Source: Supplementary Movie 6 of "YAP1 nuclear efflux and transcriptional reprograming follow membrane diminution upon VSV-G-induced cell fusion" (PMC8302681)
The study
The authors make cultured human cells fuse by expressing the viral fusogen VSV-G and washing them for 5-10 s with an isotonic low-pH buffer. They test whether the physical changes of fusion themselves affect the state of the fused cell, without tissue-specific signals.

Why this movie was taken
It is part of the measurements of cell shape and size during fusion. SUM-159 cells (human breast cancer line) express VSV-G and the plasma membrane marker CAAX-EGFP. Confocal Z-stacks (the peer review file mentions Airyscan) were turned into a 3D surface model in Imaris, so the frames show a computed surface, not raw fluorescence. Single panel, seen from the side. Colour reports measured surface area, from cyan (5898) to magenta (7256); units are not printed, and colour is not a second marker. There are 36 frames; the printed clock runs from 0:00:00 to about 0:39:44 (h:min:s), about 68 s per frame on average. The scale bar appears to read 3 µm.

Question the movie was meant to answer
Do the shape and the surface area of the cells change after fusion is triggered, and if so how and when?

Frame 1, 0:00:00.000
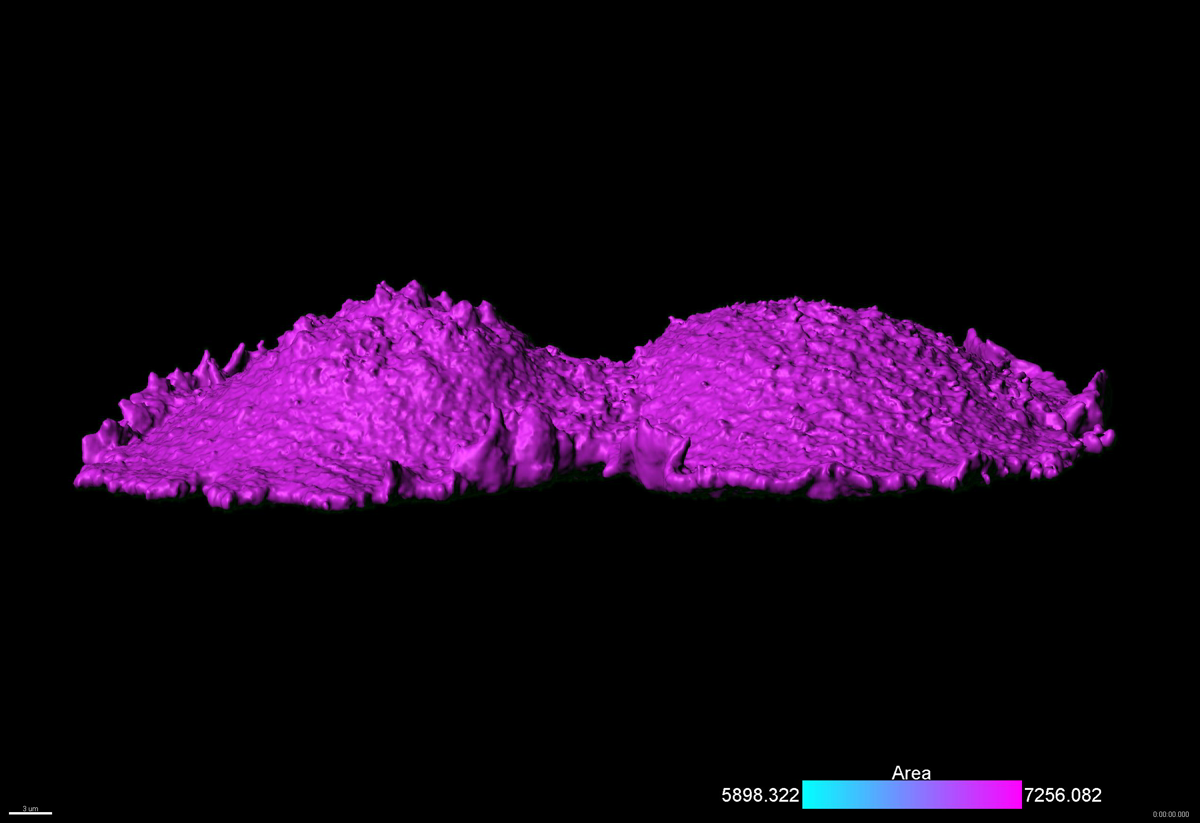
Two SUM-159 breast cancer cells lie side by side, spread on their substrate and joined by a low saddle. Each has a domed centre, where the nucleus probably sits, sloping to a thin margin. In adherent cells generally, actin polymerisation pushes such margins outward, adhesions hold them down, and cortical actomyosin tension pulls the cell toward a rounder form. The membrane is not taut: upright ruffles and spikes line the edges, short projections crown one dome, and fine wrinkles cover both. Such folds store spare membrane, though the finest texture may partly come from the surface reconstruction.

CAAX-EGFP, anchored to the inner face of the plasma membrane by its lipid tail, outlines this surface. VSV-G sits in the same membrane; at low pH it is known to refold, insert its fusion loops into the neighbouring membrane and draw the two bilayers together until a pore opens. The experiment asks whether merging then changes the cells' shape and membrane area.

At clock zero the pair still has a two-cell shape, and its measured area is near the top of the movie's range. The model encloses both as one surface, so it cannot show whether they are merely touching or already share a pore.

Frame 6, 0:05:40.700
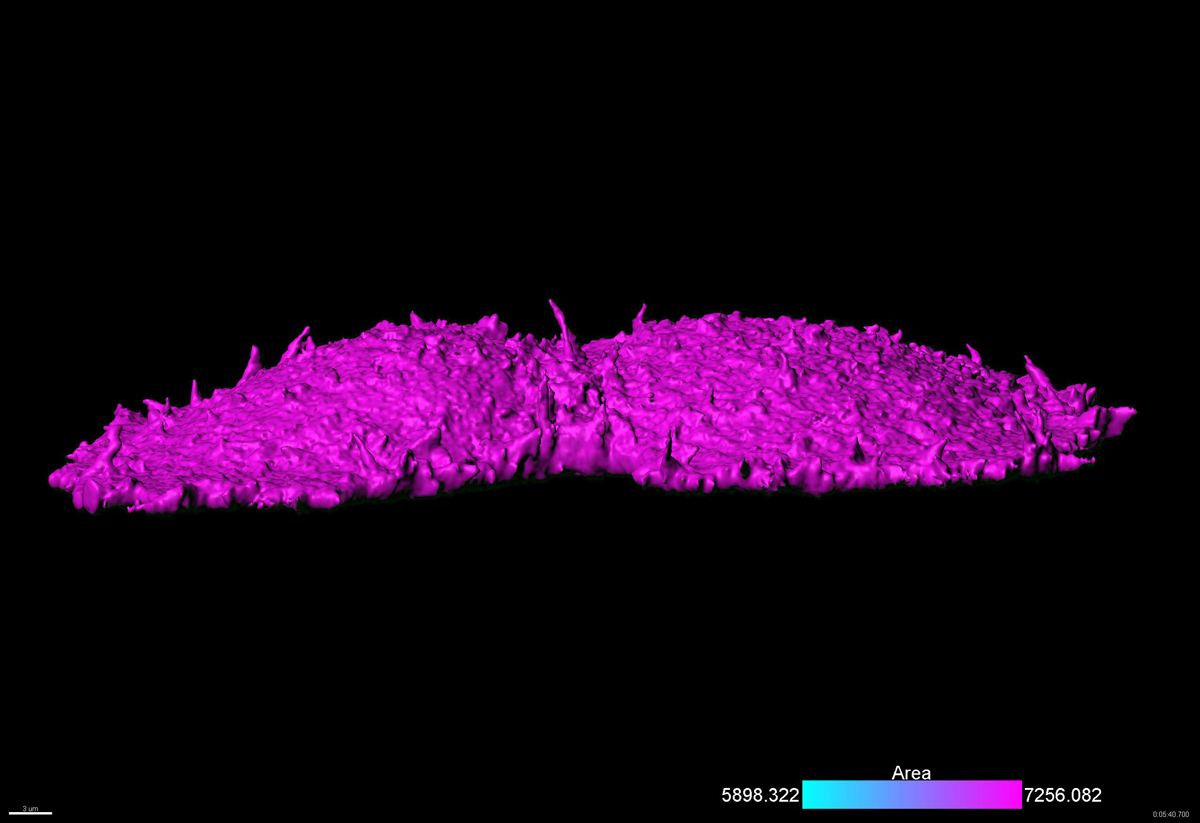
The pair is flattening and levelling into one broader mound: both domes sink, the left one most, and the saddle between them fills to about a third of its starting depth. The left margin creeps outward by about a micrometre, while the right end gains only a spike. Cytoplasm shared through an opening pore would level the pair like this, but ordinary spreading by two still-separate cells would look similar. In other VSV-G-fused cells, cytosolic dye crosses within about a minute of the acid wash (PMC6045571), so mixing could already have happened here unseen. A spiky seam still marks the junction, so their shapes have not fully merged.

Measured area falls by about 3% within the first minute or so as the crown projections and some edge ruffles subside, stays lower for about another minute, then climbs to the top of the range. During the climb, thin spikes, probably actin-supported, rise from the margins and junction, and the surface roughens. A bilayer stretches only a few percent before tearing, so the swing probably reflects membrane being folded into protrusions or added by exocytosis. Noisier reconstruction could also inflate the later area. Nothing here yet shows membrane loss sustained after fusion.

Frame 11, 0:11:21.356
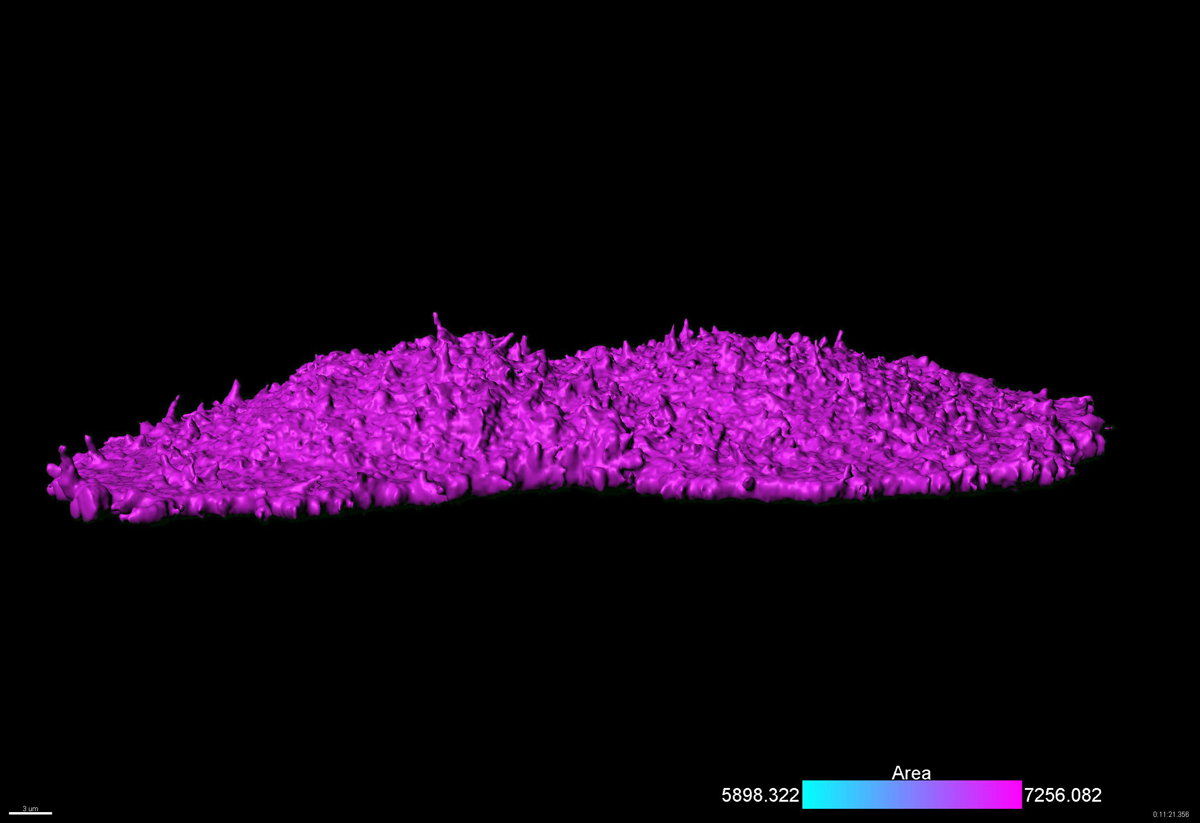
The two cells are blurring the boundary between them without yet rounding into one: the spiky seam breaks up and the cleft on their near flanks becomes a bumpy slope, but the saddle along the top is no shallower than it was five minutes ago. This fits a fusion pore widening along the contact, though a surface model cannot show the pore itself, and the stalled saddle means that levelling has paused. The tallest junction spike thins to a needle, shortens over the next two minutes and is lost among shorter projections. Both domes sink slightly, while the outer margins mostly hold, with a small retraction at the right tip, so adhesions probably still anchor the pair.

Measured area peaks and stays high for several minutes, then drops by about 2% in the last minute. The long marginal spikes also become fewer, and short, blunt bumps now cover the domes. In the study's lattice light-sheet movie of fusing cells, short bright protrusions also multiply over the cell tops, so the roughening here is probably more than reconstruction noise. Protrusions may be collapsing back into the cortex, or endocytosis may be removing membrane; smoother reconstruction could contribute. One lower reading does not yet establish sustained loss.

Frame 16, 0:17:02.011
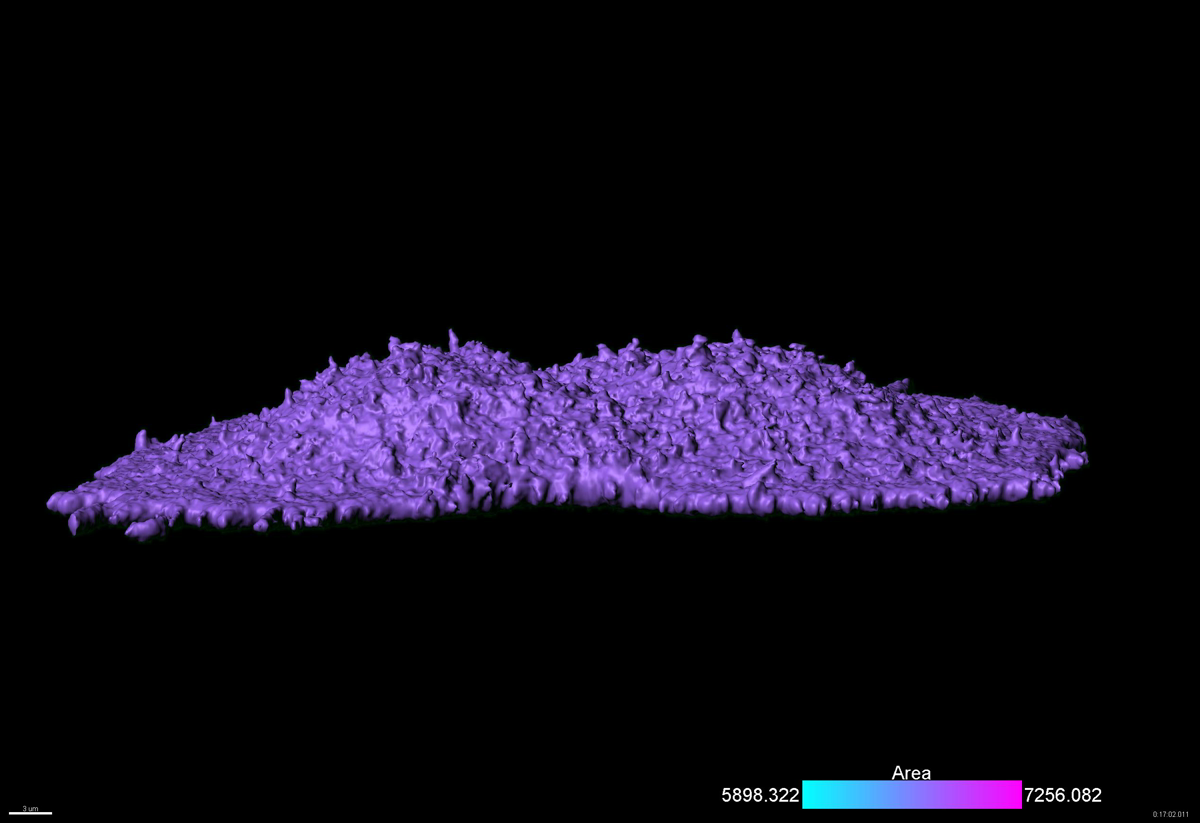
The joined cells are now steadily losing measured surface area. After the step down just before the previous frame, area holds for about a minute and then falls in every following frame, to about 7% below its peak. That step was therefore the start of a sustained decline. Both ends hold almost still apart from a retraction of about 1 µm at the right tip, so shortening of the footprint cannot explain much of the loss, although its width along the line of sight is not seen. Instead, the fine folds and spikes soften, most clearly over the right flank, where a brief spike also disappears. Folds are probably flattening into the cortex while endocytosis removes membrane; dimming or smoother reconstruction could exaggerate the loss.

The flanks thin into flatter skirts around two steeper domes, perhaps because cortical tension draws cytoplasm toward the nuclei. Deep grooves reopen at the junction midway, then fill in. The saddle remains about as deep as it was at five and eleven minutes, so rounding into one cell has stalled while area falls. This early loss therefore cannot come mainly from two domes merging into one.

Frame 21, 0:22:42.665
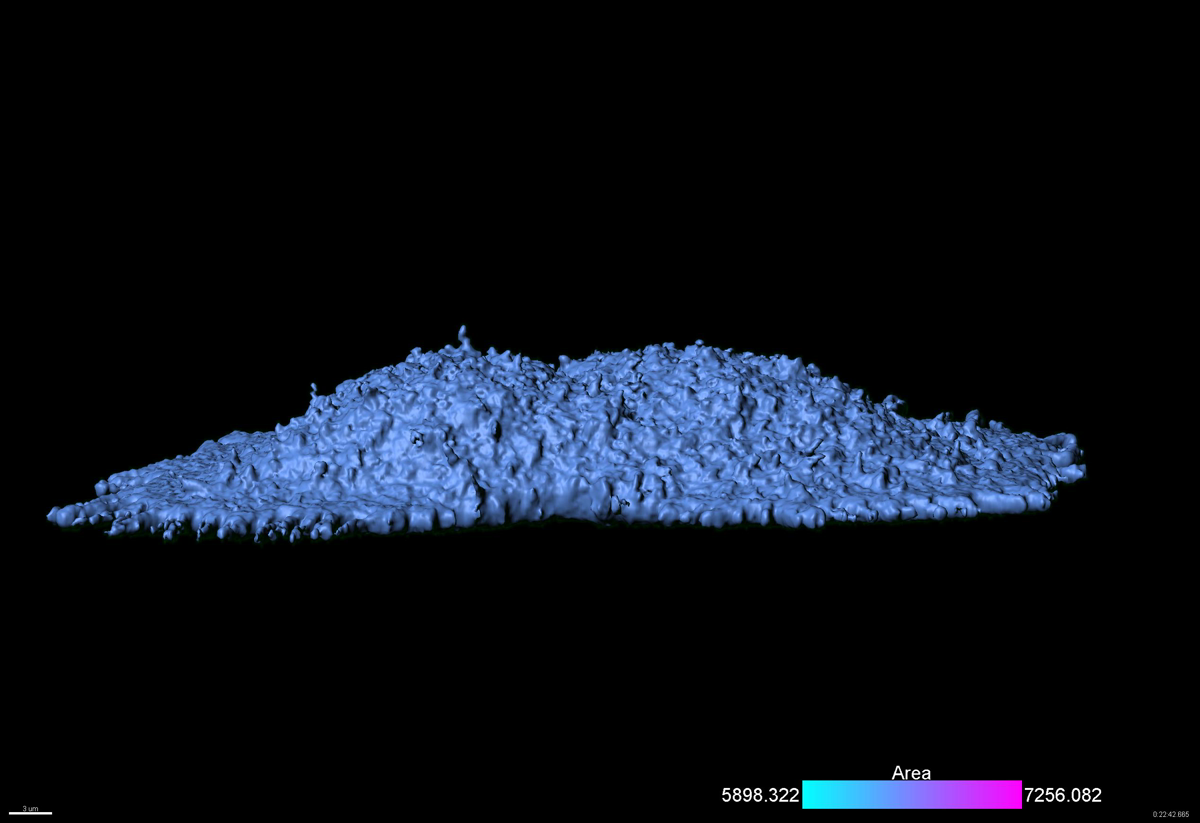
The joined cells keep losing measured surface area while their bodies draw together. Area falls for about two minutes, pauses or recovers slightly, then drops again and levels off in the lower-middle of the range, roughly a tenth below its peak. The outer tips barely move, so adhesions probably still hold the two ends, but the left margin thins and frays into short, beaded fingers. These could be retraction fibres left as the sheet behind them begins to pull back. Protrusions on the domes are mostly shorter and blunter, although single spikes still come and go. The persistent decline makes net endocytosis more plausible, but this surface model cannot separate membrane uptake from folds becoming too fine to resolve.

The two summits move modestly closer, the saddle loses a little under half of its depth, and the outer flanks thin. This is the first clear levelling since the opening minutes, and it begins well after area started to fall. Shared cortical tension could be pulling cytoplasm, and perhaps the nuclei, toward the middle, as expected of a fused cell rounding up. Upright folds deepen along the junction and then soften, but a groove and an indented margin remain, so shape merging is still incomplete.

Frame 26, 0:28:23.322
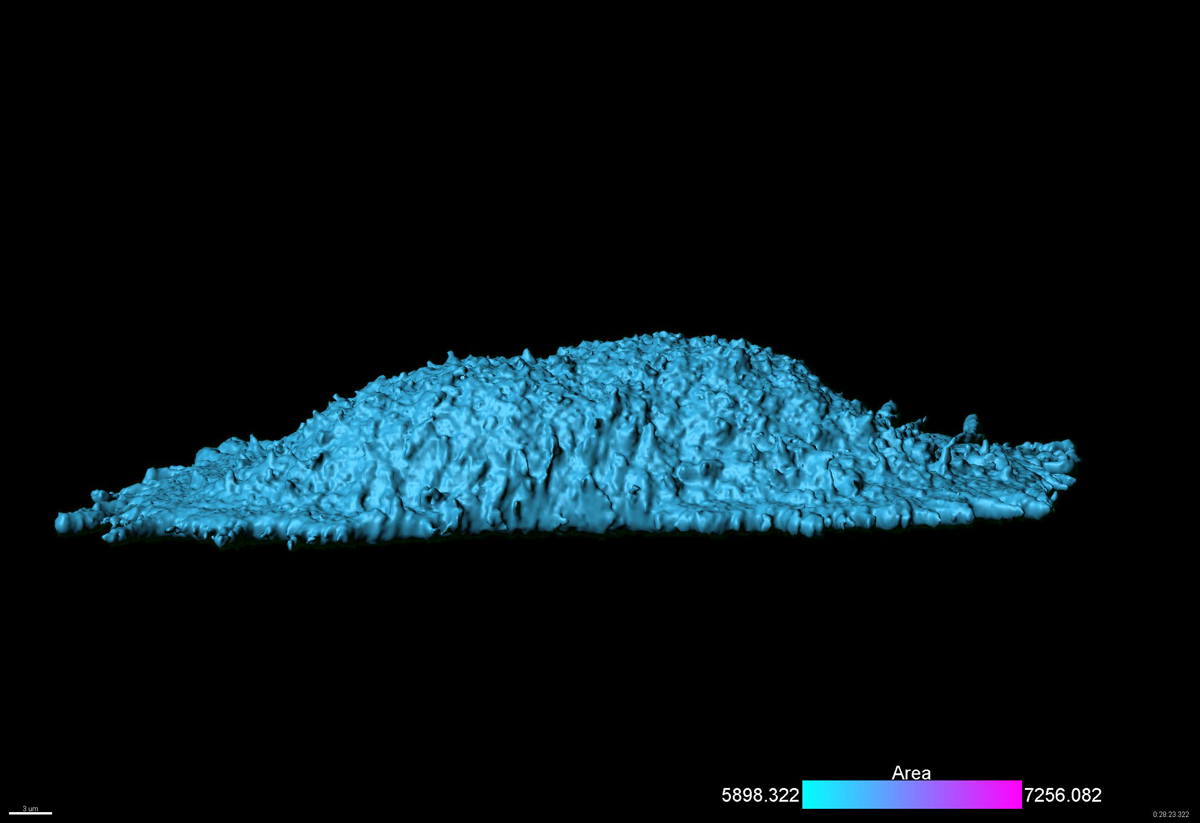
The joined cells are becoming one mound, and their measured area keeps falling. The saddle persists for the first few minutes, then nearly disappears in the last two: the left dome becomes a shoulder leading up to a single, higher summit over the right cell's side. The recessed margin at the junction also fills out. This is the strongest shape evidence so far for shared cytoplasm under a common cortex, where actomyosin tension probably evens out curvature. The nuclei remain unseen.

Area barely changes in the first minute, then drops every minute to about a quarter of the way up the range, roughly a seventh below its peak, so the earlier levelling was only a pause. The right margin retracts only slightly, but the left one splits into beaded fingers that stay in place as the sheet between them thins, as retraction fibres would. Rounded, bleb-like knobs swell along the far edge of the left skirt; pressure from a contracting cortex is one possible cause, slack membrane left by the thinning sheet another. Losing the cleft removes some surface, but net endocytosis or tighter folding probably contributes too. Upright folds now line the former junction, possibly slack membrane gathered under tension, although axial blur may lengthen them. Spikes persist on the right skirt, so smoothing is uneven.

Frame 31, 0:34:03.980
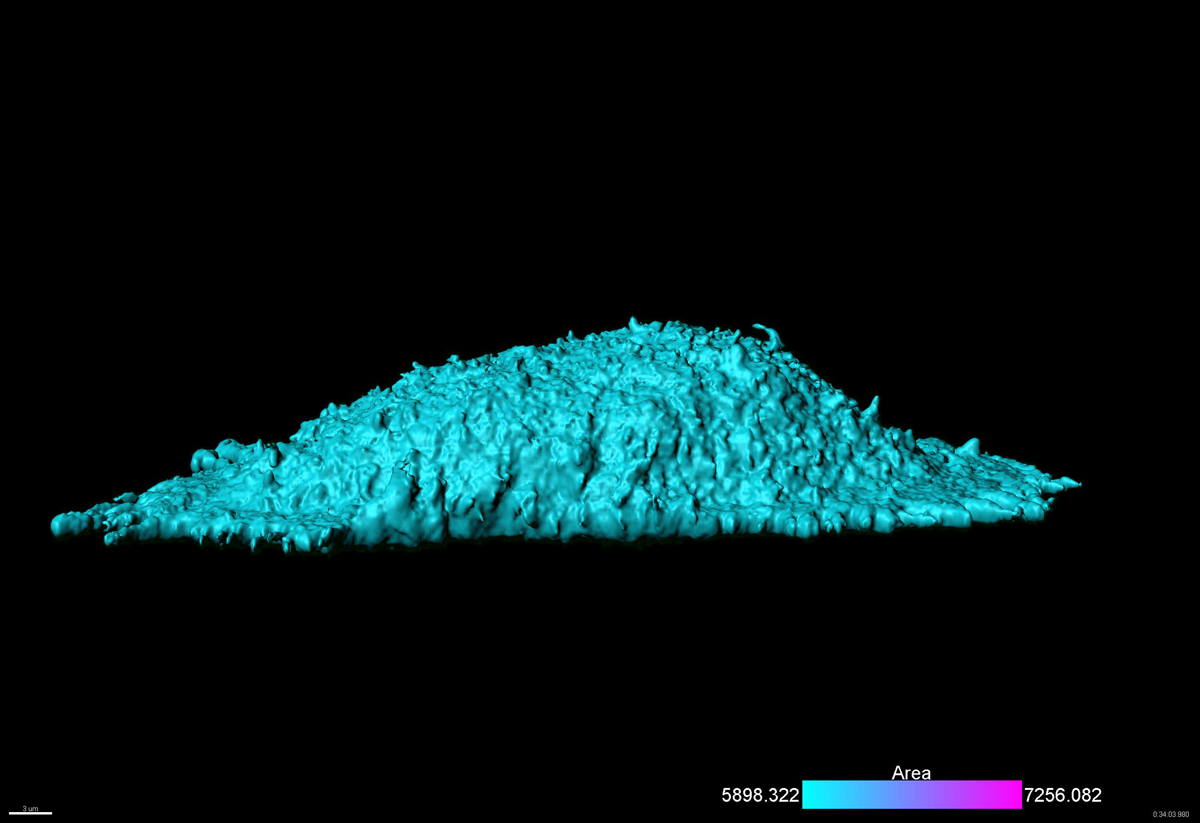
The fused cell completes the change from two domes to one peak as its measured area approaches the bottom of the range. A faint step between shoulder and summit remains for the first minute, then becomes one long slope. The outer part of the shoulder keeps its height while the former saddle fills and the summit rises. Cytoplasm is probably moving inward under a shared, contractile cortex. The peak is still lopsided, perhaps because of where the unseen nuclei lie.

Area falls in every frame, more slowly at the end, to about a sixth below its peak. The cell is heaping up on a footprint that is mostly anchored but no longer fixed: the right margin draws in by one to two micrometres, with only a late spike reaching its old position, and the left sheet thins behind beaded strands that stay put. The rounded knobs on the left skirt persist and stand out more sharply, so they are longer-lived than typical blebs, which in other cells retract within a minute or two. Merging two domes lowers the area needed to cover the same volume; endocytosis or unresolved folding could take up the surplus. Creases and isolated spikes persist, including a late hooked one near the summit, so the membrane is still not smooth.

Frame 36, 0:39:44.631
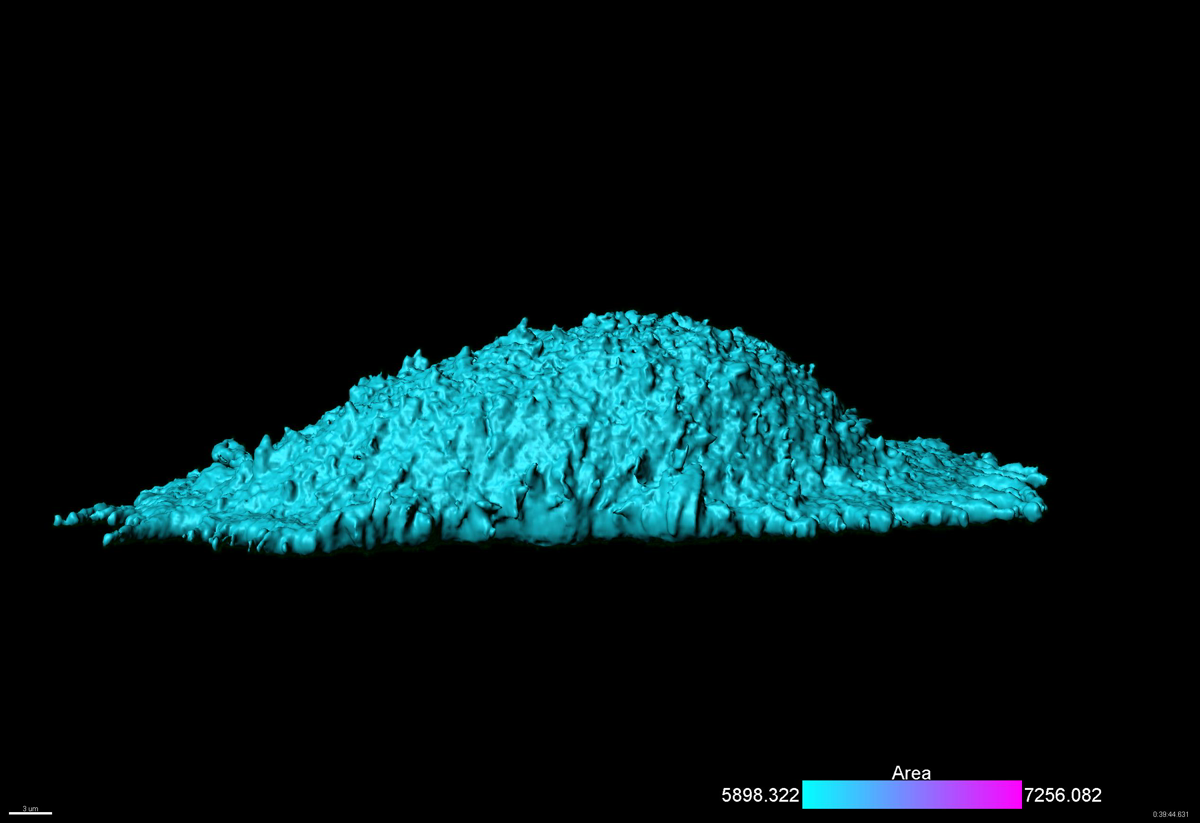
The fused cell is settling into a more compact, better-centred mound, and its loss of measured area is ending. The summit rises slightly and shifts toward the former left cell as the upper left flank fills out, while the right flank changes little. The old shoulder is thus being absorbed, probably as a shared contractile cortex evens out curvature. Most of the footprint still holds, but the left end is now little more than thin, beaded strands and the right tip has lost its last spike, so adhesions probably slow full rounding without preventing all retraction. On the left skirt the rounded knobs reduce to one stalked ball.

Area changes little for about two minutes, drops to its minimum at about 37–39 minutes, nearly a fifth below the peak, then recovers by about 2% in the last frame. This suggests membrane removal and return may be nearing balance, though one frame is thin evidence and reconstruction noise could explain so small a swing. Flap-like ruffles come and go at the near base, showing that the margin remains active.

Overall, two domes became one while area fell by nearly a fifth from its peak, in a decline that began at about 10–11 minutes. Endocytosis remains plausible but undemonstrated, and no unfused cell is shown for comparison.

